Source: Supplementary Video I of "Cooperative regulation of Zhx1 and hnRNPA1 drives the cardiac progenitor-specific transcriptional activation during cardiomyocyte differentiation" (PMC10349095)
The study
The authors differentiate mouse embryonic stem cells (line 46C) into cardiomyocytes in a dish, in steps through mesoderm and cardiac progenitors over about 8 days. They test what the zinc finger protein Zhx1 does in this process by comparing control cells (46C-Ctrl) with cells in which Zhx1 is knocked out by CRISPR/Cas9 (Zhx1-KO).

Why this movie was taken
The paper cites Videos I and II together, for the comparison of control and knockout cultures after cardiomyocyte differentiation. The file carries no label; from the order it is probably the control (46C-Ctrl), with the knockout in Video II, but this is not stated. It is a single panel of a living, attached culture, probably at about day 8, seen in transmitted light. There appears to be no fluorescent marker, so colours and shading do not report any protein. Frame interval, playback speed, magnification and scale are not given.

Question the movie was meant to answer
Does the differentiated culture show any movement, and if so, where in the field, how often, and is it coordinated between regions?

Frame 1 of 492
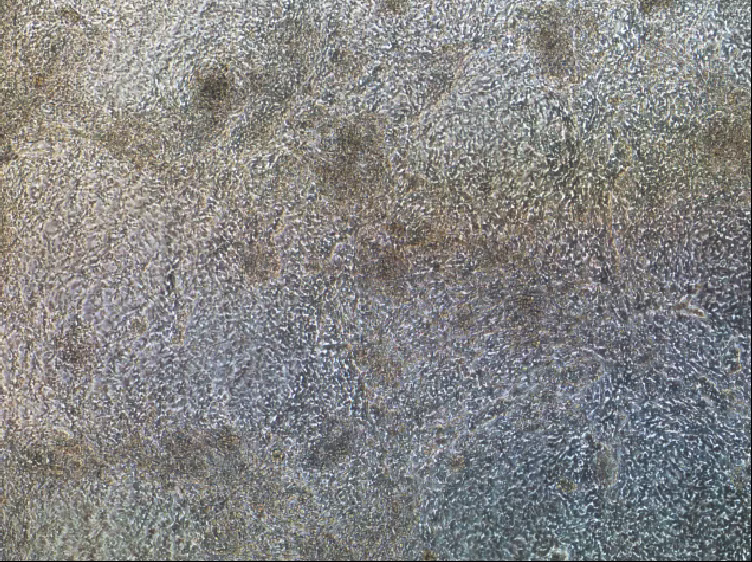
The culture is a confluent, attached sheet of cells derived from mouse embryonic stem cells, probably about eight days after being steered through mesoderm and cardiac progenitors. Small cells pack the whole field with no bare substrate. Scattered patches transmit less light, probably because cells there have piled into several layers, and a few thin ridges or strands run between them, which may be aligned cells or folds in the sheet. Without a marker, I cannot tell cardiomyocytes from the fibroblast-like, endothelial or undifferentiated cells that usually accompany them.

In cardiomyocytes generally, spontaneous depolarisation opens L-type calcium channels, calcium entry triggers further release from the sarcoplasmic reticulum, and the myofilaments shorten. Gap junctions pass the depolarisation to neighbours, so a connected patch twitches together, while non-muscle cells are merely tugged along. Regions that are poorly coupled can keep separate rhythms.

The experiment asks whether losing Zhx1 alters the formation of such working muscle; this culture is probably the control. Rhythmic, local shortening would be evidence of functional cardiomyocytes, and its timing across regions would indicate how well they are coupled. A single frame cannot show contraction, so this one establishes only a dense, continuous tissue at an unknown phase of any beat.

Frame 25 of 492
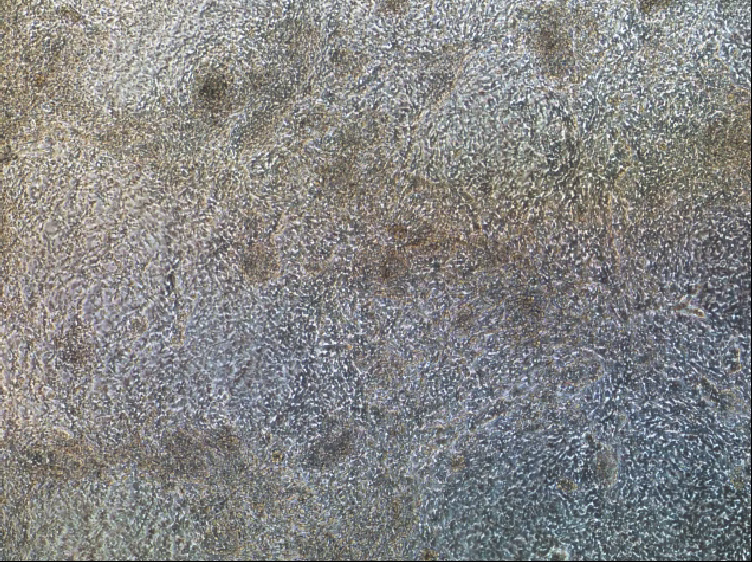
Patches of the sheet are probably contracting and relaxing, at different moments rather than all together. The patch above the centre and muscle at the right edge, both dense at frame 1, clear by about frames 5 to 8 and stay clear, while a neighbouring patch right of centre darkens by frame 5 and fades by frame 13. Around frames 7 to 12 a patch at the top edge, toward the upper right, and the ridge at the lower left are briefly denser. From about frame 16 to 25 the tissue is largely still.

Cells that shorten bunch up and thicken, which would make a patch transmit less light for a moment and recover as calcium is pumped away and the myofilaments relax. The staggered order could be a spreading wave or several weakly coupled foci. Each patch shows only one episode, so rhythm is unproven, and video compression may exaggerate the shading.

This refines my first note: some of the darkness at frame 1 was momentary, not permanent layering.

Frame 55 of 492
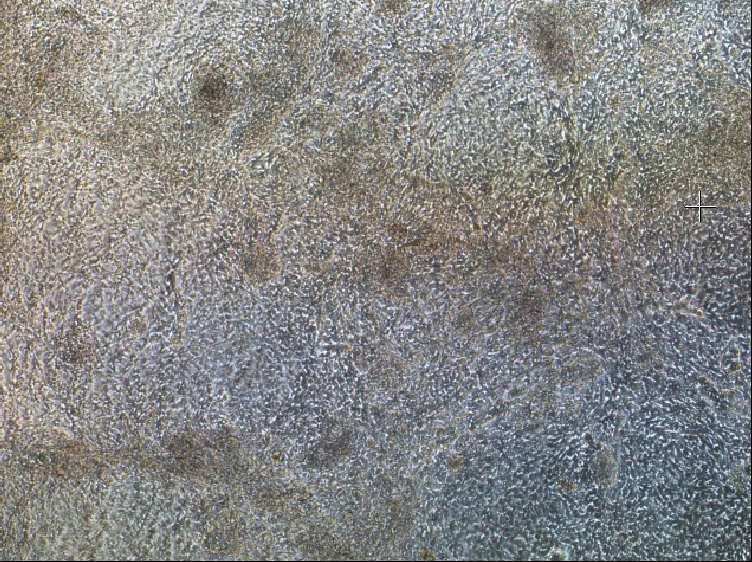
The same patches contract again in the same order, so the culture now shows a repeating beat. A small clump left of the centre draws together first, at frames 30 to 38. The patch above the centre follows at 38 to 46, with the right-edge muscle and a thin strand at the upper left shortening over nearly the same frames. Cells below the centre join at 42, the patch right of centre at 46, and the top-edge patch and lower-left ridge between 50 and 55. The patch above the centre relaxed near frame 3 and again near 46, so the cycle is roughly 43 frames; the image refreshes only every four or five frames, and real time is unknown.

A preserved order with similar lags favours linked regions over the independent foci I allowed earlier, although two cycles cannot exclude similar rhythms by chance. Probably a pacemaking area at or near the clump left of centre excites the others through gap junctions, with slow conduction where non-muscle cells or thin muscle bridges intervene. The long rest between rounds would then be the time pacemaker cells need to depolarise to threshold.

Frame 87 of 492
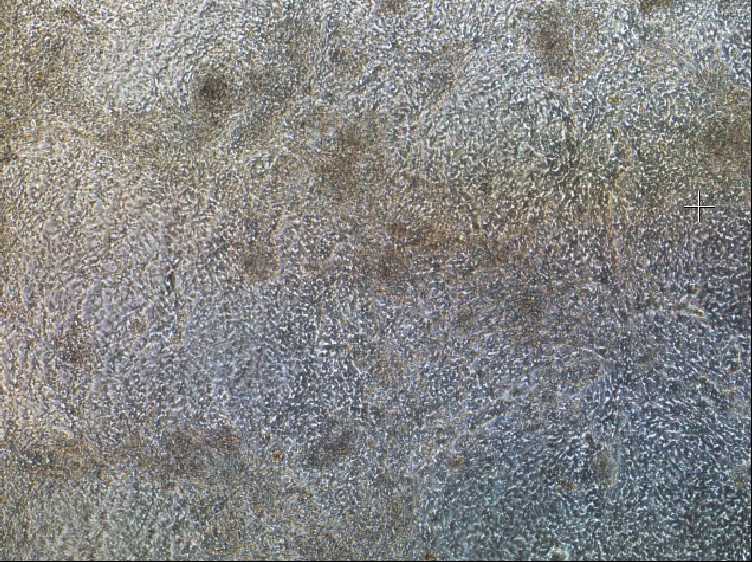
The culture finishes its second round of contraction, rests, and starts a third. The patch right of centre has largely relaxed by about frame 60 and the lower-left ridge by 68, as calcium reuptake into the sarcoplasmic reticulum would allow. The tissue then stays still until frame 75, when the clump left of centre draws together, about 45 frames after its last onset. The patch above the centre starts to bunch at 85 as the clump lets go, while the one right of centre is still relaxed. The clump has now led by 8 to 10 frames twice, so it is the earliest muscle I can see, which strengthens the case for pacemaking there.

The right-edge muscle also shortens at 85, with its cells visibly displaced, again together with the patch above the centre although the tissue between them is largely still. Either excitation reaches both by separate routes, or the right edge has its own pacemaker with a similar rate. The timing argues against one tightly synchronised sheet.

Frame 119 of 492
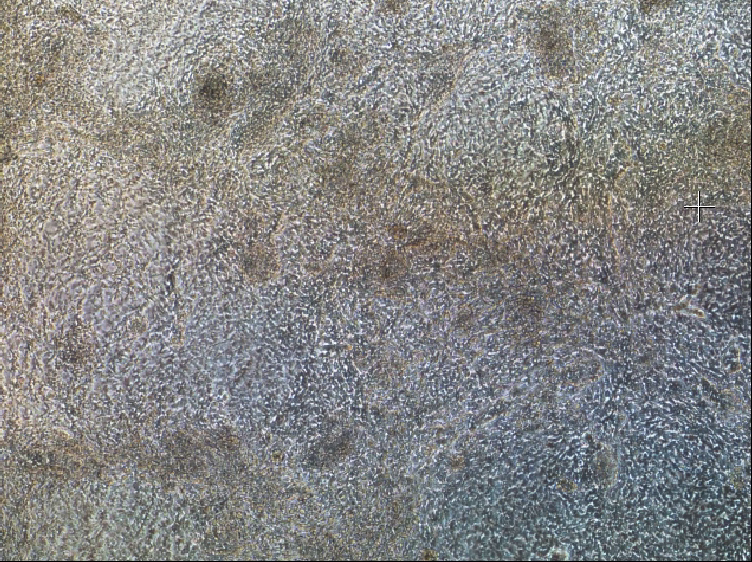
The third round of contraction spreads through the culture in the same sequence as the second, then gives way to rest. The patch above the centre is most bunched at frames 89 to 95, when cells below the centre also begin to thicken. By 98 it has relaxed, while the patch right of centre has shortened and darkened. The lower-left ridge and a strand running from it toward the bottom are densest around 103. Shortening fades by about 108 to 114, and the sheet is quiet at 119.

The right-edge muscle relaxes near 94, and the top-edge patch bunches at 98, about 13 frames after the right edge began; it also followed the right edge in the round before. The upper-left strand shortens at 98 to 107, late in this round, although it fired early in the last one. Its cycle of about 56 frames is longer than the central one, so it probably has its own pacemaker.

Elsewhere, three rounds in this order make chance alignment of independent pacemakers less likely. The lag from the patch above the centre to the lower-left ridge, about a third of the cycle, is long for coupled heart muscle. Probably sparse gap junctions or narrow muscle bridges between islands delay excitation, although contraction timing alone does not show the electrical route.

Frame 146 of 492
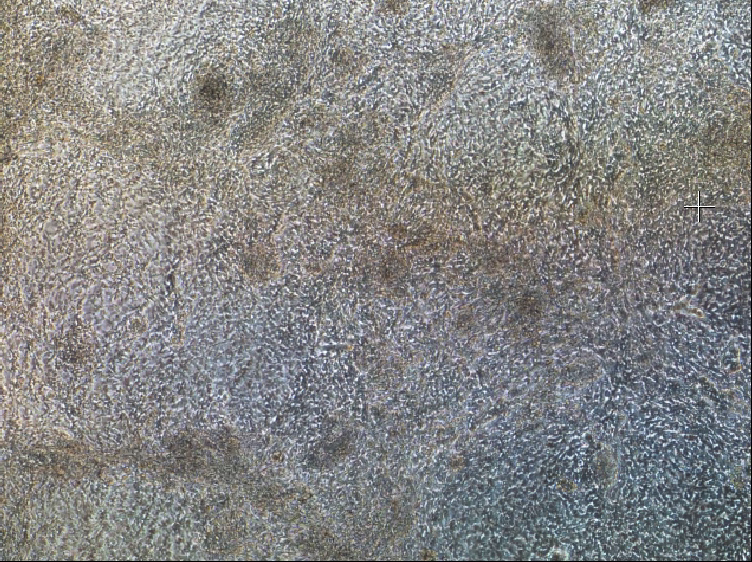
The culture runs a fourth round of contraction, and the muscle patches again shorten in relay. The clump left of centre leads at frames 120 to 128. The patch above the centre begins to bunch near 128, peaks from about 133, and relaxes more gradually, clearing by 142 to 146. One flank of the compact clump at the upper left tightens at 133 to 142. Cells below the centre thicken at 137 to 141, as does a small spot on the way to the patch right of centre. That patch is densest at 142 to 146, when the intermediate spot is already fading. By 146 the lower-left ridge and its strand have also shortened.

Starts near 38, 85 and 128 keep the beat of the patch above the centre at roughly 43 to 47 frames. The intermediate spot suggests that excitation probably passes through successive small islands of cardiomyocytes. Passive tugging alone would deform neighbours almost at once, so these delays favour active contraction in each island. The slower clearing fits calcium removal and elastic recoil outlasting the shortening phase.

The right-edge muscle starts at 128 with the patch above the centre, for the third round running, and the top-edge patch follows at 142.

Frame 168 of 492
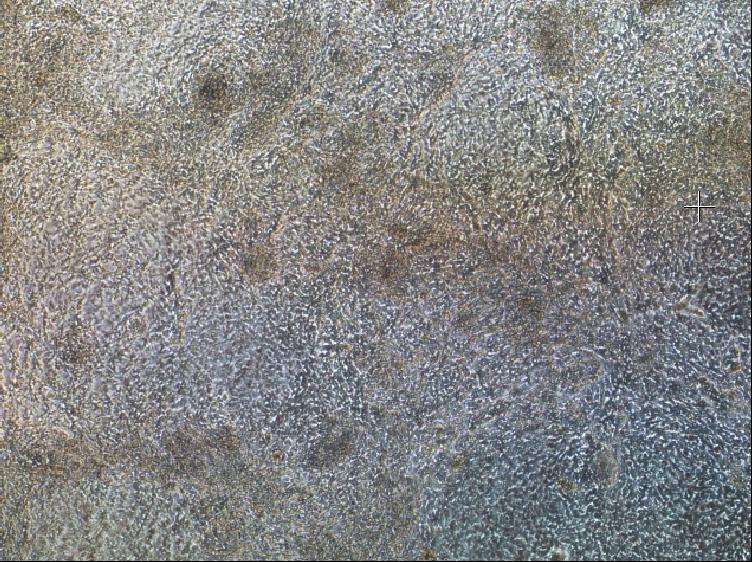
The culture finishes its fourth round of contraction and enters the rest between beats. The patch right of centre, fully bunched at frame 146, loses most of its density by about 150 to 153. The lower-left ridge and its strand toward the bottom edge still hold some shortening at 150, then ease by roughly 153 to 157, and the patch near the top edge also lightens. The regions excited last are thus among the last to relax, as expected if each island runs its own cycle of calcium release and reuptake after a delay.

From about 157 to 168 I see no new shortening, even in the clump left of centre that leads each round. Its last start was near 120, so at about 45 frames per beat the next is just due; pacemaker cells are probably still drifting toward threshold.

The compact clump at upper left stays dense through the rest, so most of its darkness reflects lasting cell layering, although its flank tightened in the round just ended. The oval mass near the bottom also stays dense; it shifts slightly while its neighbours are shortened but does not draw together, so it is probably tugged passively.

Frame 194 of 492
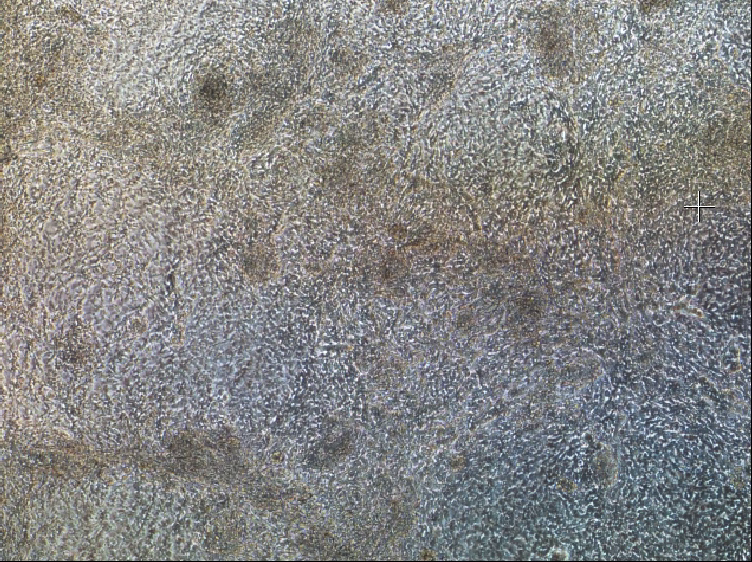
The culture fires a fifth round, but not every region takes part. The clump left of centre shortens at 169 to 175. The patch above the centre starts between 173 and 178, is densest at 181 and has largely relaxed by 190. Cells below the centre shorten at 182 to 190, and the patch right of centre peaks near 190 and is easing by 194, when the lower-left ridge and its strand have become denser.

The right-edge muscle contracts at 169 to 178, now ahead of the patch above the centre and only about 40 frames after its last onset. It is gaining on the central beat, so it probably has its own pacemaker. The top-edge patch, which followed the right edge by about 10 frames in earlier rounds, does not shorten at all this time. The early excitation probably met muscle at or before the top edge that was still refractory, and the beat was dropped, although contraction does not show this directly.

The central cycle is about 50 frames, slightly long, while its lags barely change. Variation there probably comes from the pacemaker's drift to threshold rather than from conduction.

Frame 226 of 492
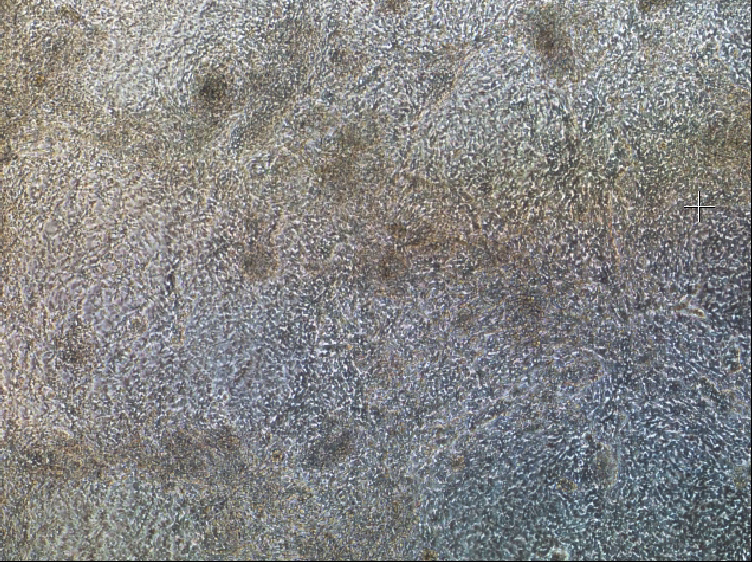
The culture completes its fifth round, rests, and begins a sixth. The patch right of centre relaxes by about 196 to 205, and the lower-left ridge's strand by about 201 to 205. The clump left of centre draws together from 212, tightly from 217, and the region above the centre starts at 226, about 48 frames after its last onset.

The right-edge muscle contracts at 208 to 217, while most of the sheet rests. This is its second short cycle in a row, about 39 frames, so muscle that contracted with the region above the centre two rounds ago now does so about 30 frames after it. A fixed delay from the centre could not slip like this. The right edge probably has its own pacemaker, shielded by poorly coupled or non-muscle cells.

The top-edge patch bunches and shifts at 217, about 9 frames after the right edge and about 75 frames after its own last contraction, so it has recovered from the missed beat. It keeps its lag behind the right edge even though both have slipped against the centre. Probably the right edge excites it, or both answer to a source beyond the field.

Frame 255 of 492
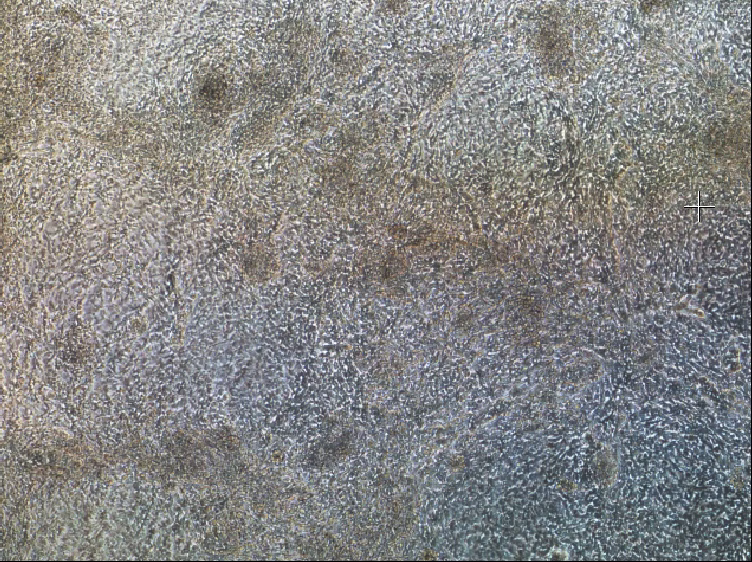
The culture carries its sixth contraction through the same relay, so the pathway between muscle islands remains stable. The region above the centre is most bunched near frame 231 and has largely relaxed by 241. Cells below the centre and the small intermediate spot shorten at about 236. The patch right of centre peaks at 236 to 241 and eases by 245 to 250, while the lower-left ridge and its strand are densest around 241 to 245. Because the intermediate spot again shortens between leader and follower, stepwise excitation through small cardiomyocyte islands remains the likeliest route.

The upper-left strand shortens at 229 to 239, about 60 frames after it last did so near 169. Its cycle remains longer than the central one, so the sheet probably holds at least three rhythms.

The right-edge patch thickens again at 255, about 47 frames after its onset near 208 and again well after the central peak. Its slip against the centre has stopped for this cycle. Either the two pacemakers now happen to run at nearly the same rate, or the centre loosely entrains it; one repeated interval cannot decide between them.

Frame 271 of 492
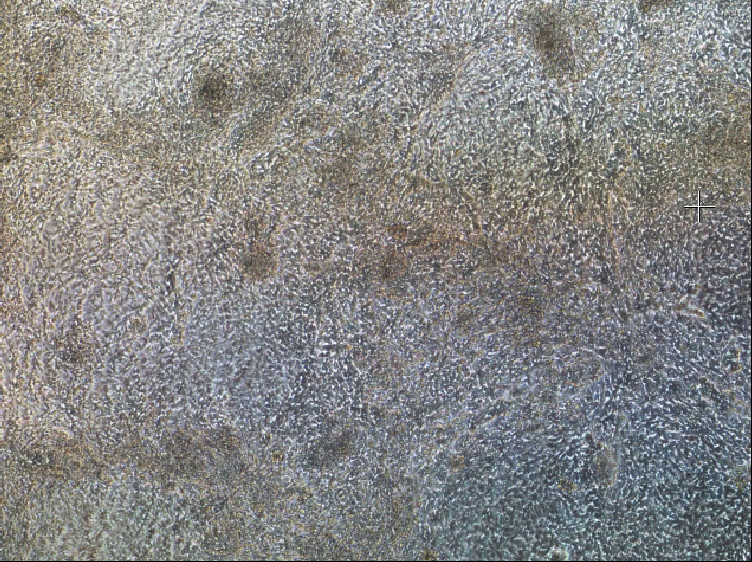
The culture passes through the rest between its sixth and seventh central rounds, while the edges run a relay of their own. The right-edge patch stays thickened until about frame 260, then fades from 263 and looks largely relaxed by 271. Cells there probably shorten and then recover as calcium is pumped away. As they let go, the top-edge patch bunches, from 264 and firmly by 269 to 271, its mass denser and displaced. It again follows the right edge's onset by about 10 to 14 frames, which supports a link between them.

The clump left of centre is drawn together from 263, about 46 frames after its last contraction, and the region above the centre is not yet clearly shortened. The clump has kept a lead of 8 to 10 frames in every round, whatever the top edge was doing, so it remains the better candidate for the central pacemaker. The top edge's early start is then probably a coincidence of phase. I cannot exclude that the clump is itself excited from tissue I do not see.

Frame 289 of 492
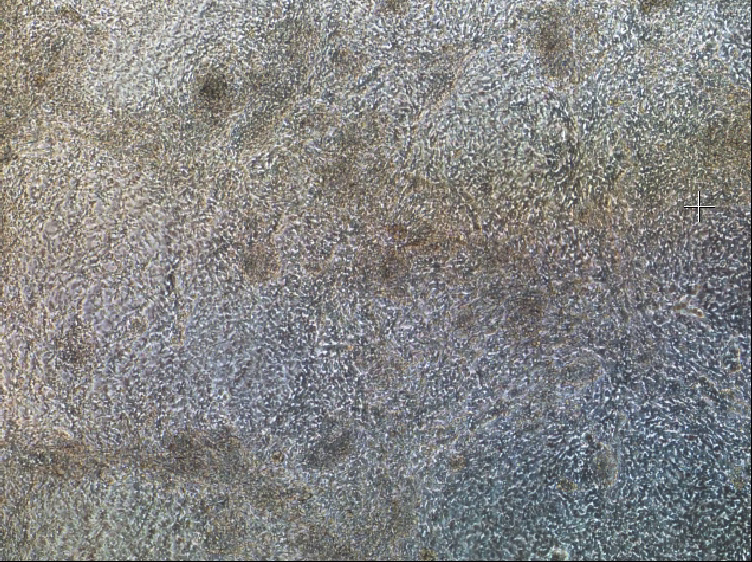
The culture fires its seventh round, and the central relay runs in its usual order about 46 frames after the sixth. The region above the centre bunches at 274, as the clump left of centre lets go, is densest around 277 to 280 and has mostly relaxed by 286. Cells below the centre shorten at 277 to 280, and the small intermediate spot thickens at 280 to 283. The patch right of centre is densest at 283 to 286 and eases by 289, when the lower-left ridge and its strand are denser. The compact clump at the upper left tightens along its flank at 276 to 284, its usual place in the relay, so it probably contains contracting cells.

The top-edge patch, already bunched at 271, is easing as the central region peaks. It followed the centre in the early rounds, missed the fifth, and has now preceded it twice, while the central sequence has stayed intact. So the top edge probably neither drives the centre nor simply follows it.

The upper-left strand shortens at 276 to 284, about 47 frames after its last contraction. That happens to match the central beat, but its earlier cycles were longer.

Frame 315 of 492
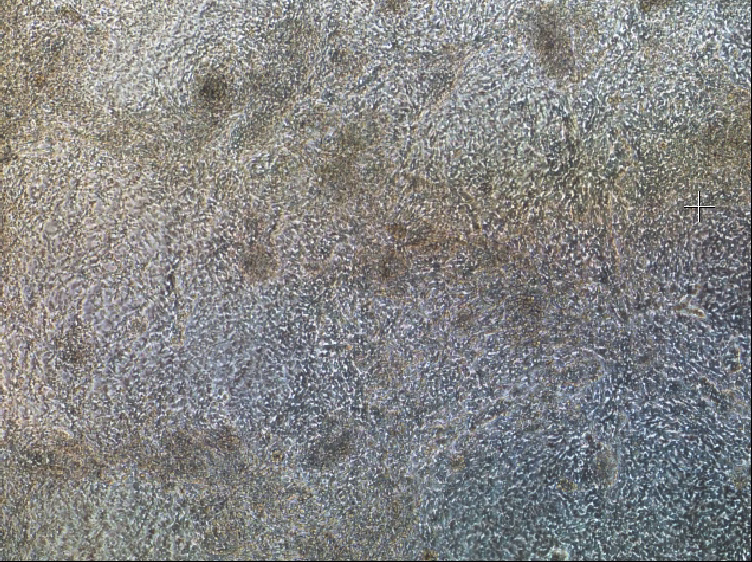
The culture finishes its seventh central round and rests, while the edge relay runs. The patch right of centre and the lower-left strand relax by about frames 293 to 298. The right-edge patch then shortens from 298, is densest at 302 to 306 and eases by 311 to 315. Its onsets have trailed those of the region above the centre by about 30, 29 and 26 frames in the last three rounds. A lag that holds after the earlier slip favours loose entrainment, although a pacemaker of nearly equal rate could still mimic it.

The top-edge patch is strongly bunched at 311, about 13 frames after the right edge began. The clump left of centre draws together from 307 to 311, about 45 frames after its last contraction. By 315 the region above the centre starts to thicken, again a few frames after the clump. The top edge also contracts just before the centre, but because the clump keeps the same lead in every round, the top edge need not be what excites the centre.

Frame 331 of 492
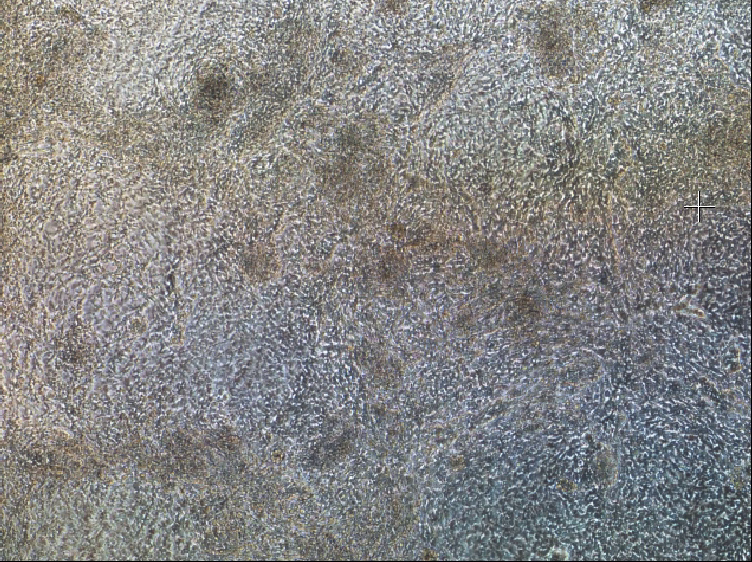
The culture fires its eighth central round about 46 frames after the seventh, so the pacing rate holds. The region above the centre is only faintly thicker at frame 318, bunches clearly by 320, is densest around 323 to 326 and is easing by 328 to 331. Cells at the centre shorten almost with it, whereas those below become dense only at 328, when the patch right of centre also condenses into several distinct foci that persist at 331. Such separate foci within one patch suggest that it is probably a cluster of small muscle islands joined by thinner or non-muscle tissue, which would slow the spread.

The clump left of centre relaxes between 315 and 320, just as the region above the centre takes over, so the hand-over between them is preserved. The top-edge patch, bunched at 315, also loosens while the centre contracts. It missed a beat earlier without disturbing the centre, so it is unlikely to drive it.

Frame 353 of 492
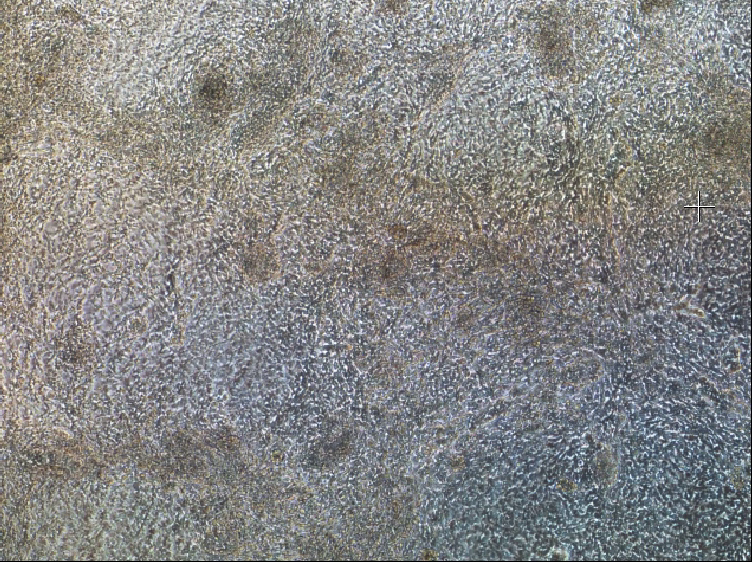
The culture completes its eighth central round, and the islands relax in about the order they contracted. The region above the centre and the cells below it lose most of their density by 335 to 338. Within the patch right of centre, the focus nearest the centre fades while the farther one is densest at 335, then eases by 338 to 342. That offset supports stepwise spread between small cardiomyocyte islands even inside this patch. The lower-left ridge's strand shortens at 335 to 338 and clears by about 346, so the last-excited muscle again recovers late.

The upper-left strand shortens at 333 to 345, about 57 frames after its last contraction. In the two previous rounds it contracted with the clump at the upper left, early in the relay; now it comes near the end, so it keeps slipping against the central beat as an independent, slower pacemaker would.

The main relay then rests, probably while its pacemaker cells drift back toward threshold. By 353 the right-edge patch is thickening again, about 53 frames after its last onset, its longest cycle so far. It now trails the centre by slightly more than before, so any entrainment is loose.

